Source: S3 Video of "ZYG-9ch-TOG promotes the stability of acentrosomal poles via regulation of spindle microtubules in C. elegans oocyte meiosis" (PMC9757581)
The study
C. elegans oocytes build meiotic spindles without centrosomes. The authors tagged endogenous ZYG-9 with degron::GFP in worms expressing the TIR1 ubiquitin ligase in the germline, so that adding auxin targets ZYG-9 for degradation by the proteasome. They use this to test what ZYG-9 does in spindles that have already formed.

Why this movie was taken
It is a second example of acute auxin treatment. The oocyte was arrested in Metaphase I by emb-30(RNAi), dissected into Meiosis Medium containing 100 µM auxin and mounted for imaging immediately. Top panel: mCherry::tubulin (microtubules). Bottom panel: degron::GFP::ZYG-9 in the same oocyte. Both are shown in grey. Spinning disk confocal; each frame is a maximum intensity projection of z-slices 1 µm apart. The printed clock (min:sec) runs from 00:00 to 30:00 over 61 frames, so about 30 s per frame. Scale bar 5 µm. Vehicle-treated oocytes, filmed separately, are the control.

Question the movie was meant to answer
What happens to the ZYG-9 signal and to the organisation of a pre-formed spindle, if anything, during auxin treatment, and over what time?

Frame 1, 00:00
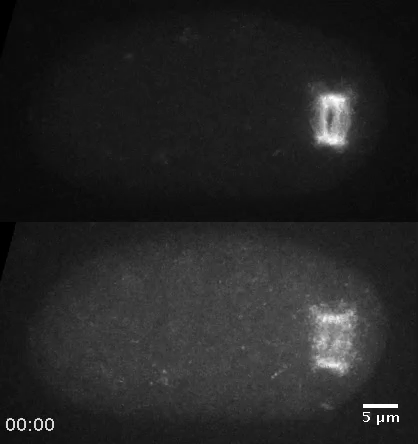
The oocyte is holding a finished, bipolar Meiosis I spindle, built without centrosomes. In *C. elegans* oocytes, microtubules nucleate near the disassembling nuclear envelope, and motors and crosslinkers sort their minus ends outward and gather them into poles [PMC8963883]. EMB-30 is a subunit of the anaphase-promoting complex, so its depletion blocks anaphase and lets the authors ask about maintenance of a spindle rather than its assembly. ch-TOG proteins elsewhere bind tubulin and promote microtubule growth; whether ZYG-9 is needed to keep these poles organised is the test. Auxin should bridge TIR1 to the degron, marking ZYG-9 for the proteasome.

At this moment the spindle is intact. Tubulin is concentrated at two broad, flat poles whose bands lie about 5.6 µm apart, centre to centre, and are joined by lengthwise bundles; the whole spindle is about 7 µm long. The dark channels between the bundles are probably where the bivalents sit, though chromosomes are unlabelled. The spindle lies near one end of the oocyte, with its axis roughly parallel to the nearby cortex. ZYG-9 is still plentiful: it is enriched at both poles, speckled along the spindle and slightly beyond the densest tubulin, with a diffuse pool in the cytoplasm that could exchange with it. Auxin entered with dissection, so some degradation may already have begun, but it has not visibly disturbed the structure.

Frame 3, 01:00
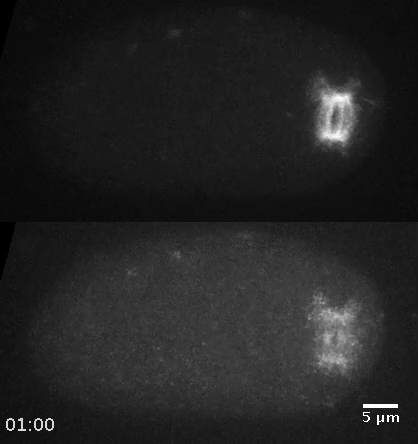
The spindle keeps its bipolar core, but microtubules are beginning to spread outward from one pole while ZYG-9 becomes less concentrated at both. Tubulin that was only a faint fringe at the two corners of that pole extends progressively into horn-like tufts over the minute, and ZYG-9 speckles occupy the same tufts. The other pole shows only slight fuzz, and the lengthwise bundles and central channel persist. The tufts could be microtubules growing out from the pole, or pole microtubules that are no longer tightly gathered; the movie shows no polarity to separate these.

ZYG-9's sharp polar bands are still present at 00:30 but weaker and more diffuse at 01:00, whereas the cytoplasmic pool has changed little. This could be the first loss through degradation, though one step could also reflect focus or bleaching. With much ZYG-9 remaining, attributing the tufts to its loss is premature; arrested spindles may also fluctuate this way, which the vehicle controls would test.

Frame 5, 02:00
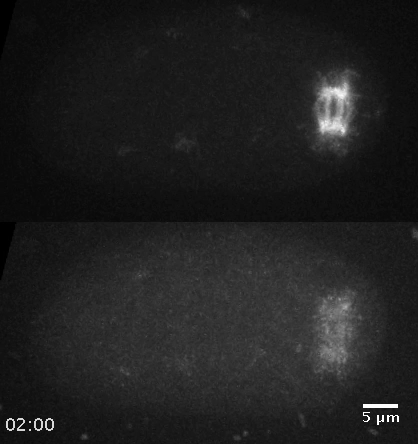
Microtubules are now splaying outward from both poles while ZYG-9 loses its polar enrichment, yet the bipolar core holds. At the first pole the horns shorten and broaden by 01:30, then project as straighter tufts at 02:00, so these microtubules are dynamic rather than steadily elongating. The opposite pole's slight fuzz grows into a skirt reaching roughly 2–3 µm beyond the dense band. The lengthwise bundles stay distinct and the pole bands are still about 5 µm apart, centre to centre, so the spindle is not collapsing. Away from the spindle, new tubulin clusters appear near the cortex at 02:00, so microtubules may also be assembling elsewhere.

ZYG-9 still forms bands at both poles at 01:30, but by 02:00 it is nearly even along the spindle and tufts, and the cytoplasmic pool has dimmed too. A little over half of its starting spindle signal remains. Because polar tubulin remains sharp, defocus is a poor explanation. Loss from both pools fits degradation, with bleaching as a possible contributor. Fraying at both poles makes weakened pole cohesion more plausible, but microtubule growth could look the same, and one oocyte cannot establish cause.

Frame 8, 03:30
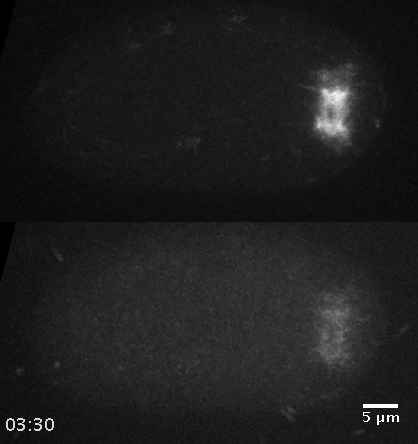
The spindle stays bipolar while the layout of its core fluctuates and its frayed poles persist. At 02:00 several lengthwise bundles flanked separate channels. A bowed bundle on the side facing the oocyte interior is still visible at 02:30 but no longer distinct at 03:00, and by 03:30 hazy tubulin surrounds one small gap. The core looks roughly 1 µm narrower, while the pole bands draw together only slightly, to about 4.6 µm. Bundles may be merging or losing their alignment around the bivalents; rotation about the spindle axis could also hide channels in projection, so this need not be a loss of order.

Frayed microtubules persist beyond the first pole as a broad veil, and a thin fibre projects sideways from its corner. The opposite skirt has shrunk to a short, lopsided tuft, so splaying is not simply progressive. Small tubulin clusters are becoming more numerous near the cortex.

ZYG-9 keeps fading on the spindle and in the cytoplasm, consistent with continuing degradation plus possible bleaching. About 40% of the starting spindle signal remains, so the poles fray well before ZYG-9 is gone, although causation still needs the vehicle control.

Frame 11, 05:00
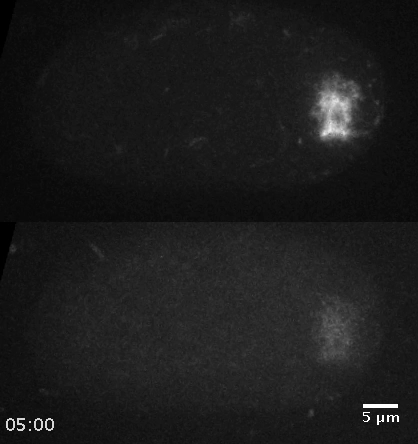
The spindle remains bipolar, but its two poles gather and fray independently of each other. Through 04:30 the first pole keeps a lumpy band, separated by a dark gap from the veil of frayed microtubules beyond it. At 05:00 band and veil overlap as a ragged, wider mass, whereas the second pole has lost its skirt and formed a sharp, flat edge. Weak cohesion at one pole could do this, as could tilt of the spindle in projection. The pole bands are now roughly 4–4.5 µm apart, about 1 µm closer than at the start, so modest shortening or tilt accompanies the fraying.

Lengthwise bundles still flank a central channel, and a bowed interior-side bundle is visible again at 04:00, so the core keeps its bundled order.

A thin curved fibre links the second pole's corner to brighter tubulin at the nearby cortex; it may be attached or merely overlap in projection. Tubulin clusters have also multiplied around much of the oocyte cortex, which suggests that microtubule assembly is changing beyond the spindle. ZYG-9 is fainter and even, with no polar bands, but at nearly 30% of its starting spindle signal it is still slightly enriched there, so pole fraying proceeds while a residue remains.

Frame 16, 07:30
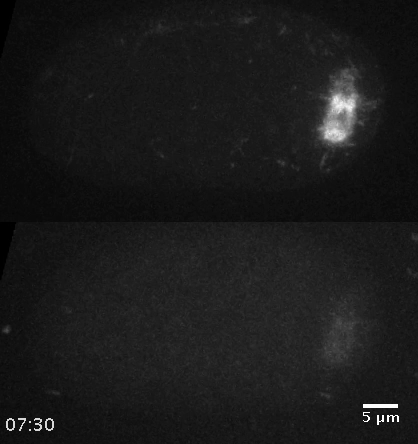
The spindle is being continually remodelled but remains bipolar, so its poles can still regather microtubules with little ZYG-9 left. The first pole shows a distinct band by 05:30, which sharpens at 06:00, with the frayed veil again separate beyond it. The second pole's sharp edge does not last: it frays at 06:00, then gathers into a compact mass by 06:30. Each pole therefore fluctuates over 30–60 seconds rather than failing progressively.

The first pole also swings toward the oocyte end, tilting the spindle by roughly 15–20°, while bowed bundles enclose a gap at 06:30–07:00. By 07:30 the core is narrower, and the bands lie about 4–4.5 µm apart, little changed since 05:00; out-of-plane rotation could contribute to both. The thin link to the cortex has gone, but fine fibres now project sideways from the spindle.

ZYG-9 dims further to a faint, uniform spindle haze, about a fifth of the starting signal. Persistent fraying alongside regathering suggests weakened pole stability rather than outright pole loss.

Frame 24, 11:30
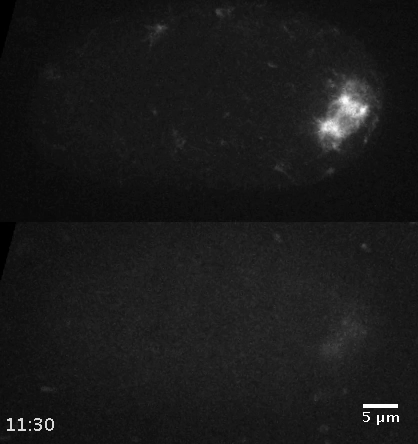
The spindle turns and its poles fluctuate in shape, but it stays bipolar and no longer shortens clearly. Its axis reaches about 30° from its starting direction by 09:00 and 40–45° by 11:30, bringing the first pole toward the oocyte-end cortex. With the APC blocked, this is unlikely to be the rotation that normally precedes anaphase; drift or uneven microtubule contacts could produce it.

The first pole broadens at 09:00–09:30 and extends an arm toward the cortex, regathers into a straight band by 10:00 beside a clear central channel, then breaks into separate bright foci by 11:30. The second pole gathers tubulin on its interior side, with frayed microtubules beyond. Crosslinking and sorting forces evidently still pull bundles together but probably cannot hold each pole as one stable unit.

The poles remain about 4–4.5 µm apart. ZYG-9 is reduced to a very faint spindle haze, about 13% of its starting signal. The tubulin clusters near the cortex, already numerous by 05:00, persist, and the largest become brighter, one of them star-like. In other work, loss of ZYG-9 raises microtubule levels throughout the oocyte cortex [PMC9851561], so this could be a second effect of depletion, but vehicle controls must show whether it is unusual.

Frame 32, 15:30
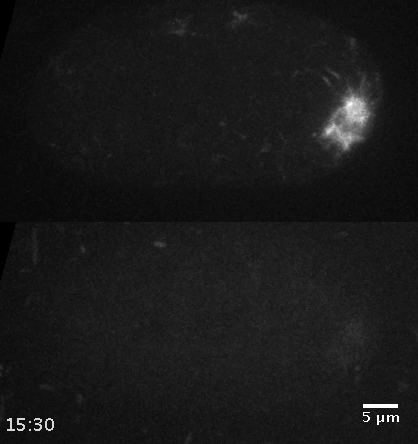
The spindle is losing a clear two-pole layout, at first only intermittently, although its microtubules stay together. The first pole still has a band with a side arm at 12:00, while the axis turns further, to about 50° from its starting direction at 12:30. It then swings back to about 25° by 14:00, so the earlier turn was not a lasting reorientation. During this swing, at 13:30–14:00, bundles curve around several gaps in a rounded cage with poorly bounded poles. Two brighter ends are visible again at 14:30, but at 15:00 the spindle is a compact oval with several bright foci. At 15:30 the ends are unequal: the first pole is a dense mass with fine fibres fanning out and short rods lying beyond it, while the second is split into two prongs. Turning out of plane could blur the poles at times, but would not readily explain the split or the rods.

Crosslinking probably still holds bundles together locally without keeping each pole unified. The spindle is not shortening further: its ends remain about 5 µm apart.

ZYG-9 is barely above the cytoplasmic level, about 7% of its starting excess, so this remodelling continues with little left. Tubulin clusters near the cortex persist and change shape, suggesting dynamic assemblies.

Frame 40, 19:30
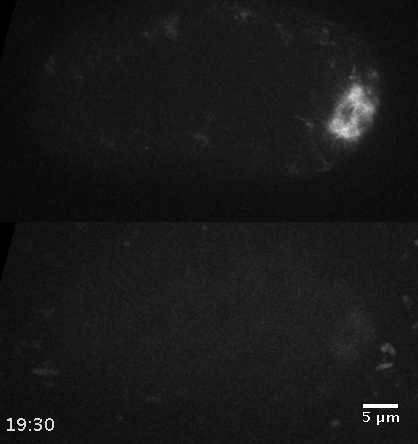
The spindle settles into a closed, cage-like form with no clearly organised pair of poles, though its microtubules still hold together. At 16:00 the second pole is still lobed and fine fibres fan from the first. By 17:00 the two prongs have merged into a continuous rim, and most of the fan has gone. From 17:30 to 19:30 bundles curve around one or more central gaps in a mottled oval, tapering somewhat at the first end by 19:00–19:30 and broad at the other. The gaps may hold bivalents. The oval stays about 8 µm long overall, so this is reorganisation, not collapse; viewing a spindle partly end-on could contribute.

Individual fibres still come and go, including a short projection beside the first pole at 18:00. Crosslinkers probably keep bundles attached without focusing their ends. ZYG-9 remains a faint haze over the cage with no clear further decline, perhaps a residue, background or a little tubulin signal leaking into that channel. Cortical tubulin clusters persist without a clear change in number.

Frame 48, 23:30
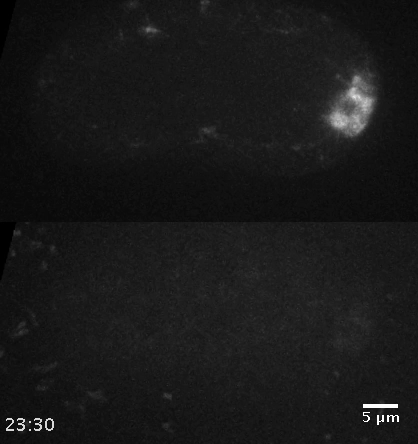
The spindle remains an unfocused cage, but its bundles keep rearranging without restoring a stable pair of poles. Between 20:00 and 21:30 it draws into a more slanted, tapered form as tubulin gathers into a bright corner on the interior side of the second end. A small loop then bulges from that end, clearest at 22:00, while the first end sends a thin arm along the nearby cortex. By 23:00 the arm has been replaced by a lumpy tuft, which shortens to a narrow lobe by 23:30 as bundles again surround a rounded gap. The brief tapering was therefore not recovery of bipolarity, though tilt may contribute to these shapes.

Local crosslinking probably still gathers microtubules, but into shifting foci rather than two shared poles. ZYG-9 stays a barely detectable haze, so this continued remodelling needs little of it.

The oocyte itself is also changing shape: the middle of one flank moves inward by about 2 µm, and tubulin clusters line it. Cortical contraction could do this, but so could pressure or fluid loss in a dissected cell. On the opposite flank another cluster becomes compact and bright, far from the spindle, by 23:30.

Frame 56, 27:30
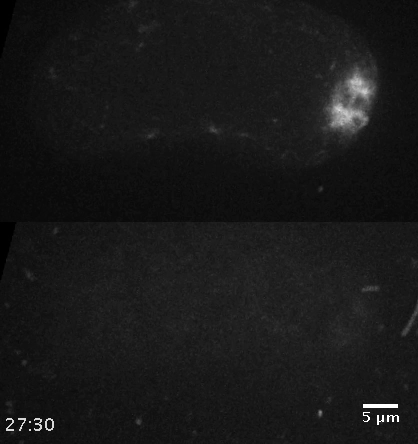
The spindle divides its tubulin between two bright masses, but as part of a chambered cage rather than a restored bipolar layout. The rounded cage still encloses a gap at 24:00. By 25:00 two masses about 5 µm apart flank a dimmer middle, and this arrangement lasts through 27:30. A small loop of bundles caps the second mass on its cortical side, clear from 25:30, so that mass is a ragged crosswall between the loop and the gaps rather than the end of the spindle. The first end stays lumpy and frayed. Because the masses are not moving apart, this is not anaphase-like separation.

Sorting and crosslinking can probably still collect microtubules into a few masses, but not gather their ends into two poles. Tilt may contribute to the shapes.

ZYG-9 remains a trace haze; the bright rods and specks outside the oocyte, some visible in both panels, are probably bacteria or debris. The brightest cortical tubulin cluster disperses from about 26:00, consistent with a dynamic assembly, while two others persist on the opposite flank. That flank keeps bending inward and is clearly concave by 27:30, through cortical contraction or outside mechanical causes that the movie cannot separate.

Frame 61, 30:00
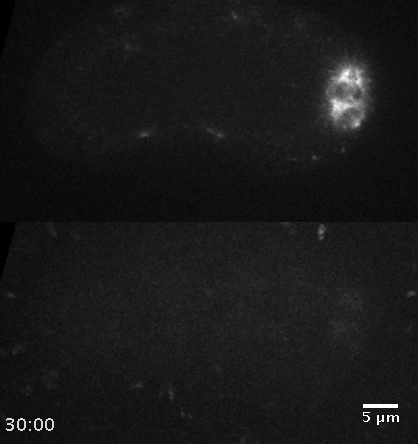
The oocyte ends with a multi-chambered cage of microtubules rather than a bipolar spindle. The small loop at the second end widens from 28:00 into a rounded chamber capping that end, separated by a crosswall of dense tubulin from two adjoining gaps. Bundles probably wrap around bivalents while local crosslinking gathers them where they meet; in oocytes that lose their poles through dynein depletion, bundles do stay attached along the sides of individual chromosomes [PMC8963883]. The cage's long axis also swings back through about 20°, ending close to its direction at 00:00, so some of the change in shape is turning.

Short fibres fringe the first end from 29:00 and bristle around most of the cage by 30:00, suggesting that microtubules still grow outward or escape bundling. The cage remains about 9 µm long, without anaphase-like separation.

ZYG-9 stays a trace haze. Overall, its polar enrichment vanished within about 2 minutes, while clear bipolarity lasted roughly 12 and never stably returned. This order fits a role in maintaining poles, pending comparison with vehicle-treated oocytes.

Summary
Without centrosomes, the oocyte must keep its spindle microtubules gathered into poles by crosslinking and sorting; the APC block prevents anaphase from ending that task. At 00:00 the spindle is bipolar and ZYG-9 is enriched at both flat poles. Microtubules begin to splay from one pole by 01:00 and from both by 02:00, as ZYG-9 loses its polar bands. ZYG-9's spindle signal halves by about 02:30, is even along the spindle at 40% by 03:30, and is at 13% by 11:30.

The poles do not fail in one step. They fray, regather and break into foci, while the distance between them falls from about 5.6 to 4–4.5 µm by 05:00 and then holds. The axis turns about 50° by 12:30, then swings back. Clear bipolarity lapses around 13:30, and a closed cage is present by 17:30–19:30. Tubulin divides into two masses at 25:00–27:30, but a loop already caps one of them, and the oocyte ends with a multi-chambered cage about 9 µm long. Bundling therefore persists, probably through other crosslinkers, while pole organisation is lost.

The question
The movie answers this partly. The ZYG-9 signal clearly falls: its polar bands disappear between 01:30 and 02:00, its spindle and cytoplasmic pools fade over the next minutes, and only a low plateau of about 7% remains from 15:30. The pre-formed spindle also clearly loses order, with fraying from 01:00, fragmented poles at 11:30 and cages at 19:30 and 30:00. Substantial disorganisation follows the ZYG-9 decline by minutes, which fits a role in maintaining poles. In the vehicle-treated oocyte filmed separately (S4 Video), ZYG-9 on the spindle falls by less than a fifth in 16 minutes, and the spindle, after turning end-on for a while, is still bipolar with ZYG-9 at both poles. That makes bleaching, arrest and dissection poor explanations for most of the change here, although it is one oocyte followed for about half as long. Early fraying overlaps with abundant ZYG-9, and tilt obscures some shapes, so how much loss is needed is not shown.

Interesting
1. Tubulin clusters near the cortex are few at 00:00–01:30, increase from 02:00, and are numerous by 05:00, so they follow the fall in ZYG-9 closely. Loss of ZYG-9 is known to raise cortical microtubule levels in oocytes [PMC9851561]. I am confident in the increase, less in the cause, because the vehicle movie is cropped to the spindle. Count clusters in whole vehicle-treated oocytes, and track growing ends with labelled EBP-2.

2. ZYG-9 loses its polar bands before its general spindle signal, while polar tubulin stays sharp. Its polar recruitment may depend on total concentration or rapid exchange, perhaps with its partner TAC-1. Moderate confidence in the order, low in the mechanism. Measure exchange by FRAP and image tagged TAC-1 during auxin treatment. The late haze follows the tubulin pattern, so an untagged strain carrying mCherry::tubulin would show whether it is residual ZYG-9 or leakage between channels.

3. Microtubules form rounded chambers at 30:00, with short fibres bristling outward. Bundles may wrap individual bivalents after pole cohesion fails, while unbundled ends escape. Moderate confidence in the chambers, low in their contents. Label histone, view the z-stacks in three dimensions, and remove crosslinkers or motors such as KLP-18.

4. One flank of the oocyte bends inward from about 20:00 and is concave by 25:00–30:00, with tubulin clusters along it. Cortical actomyosin makes shallow ingressions during normal polar body extrusion [PMC10569601], but this oocyte is arrested, and pressure or fluid loss could do the same. I am confident in the shape change, unsure of the cause. Label myosin and compare vehicle-treated oocytes.

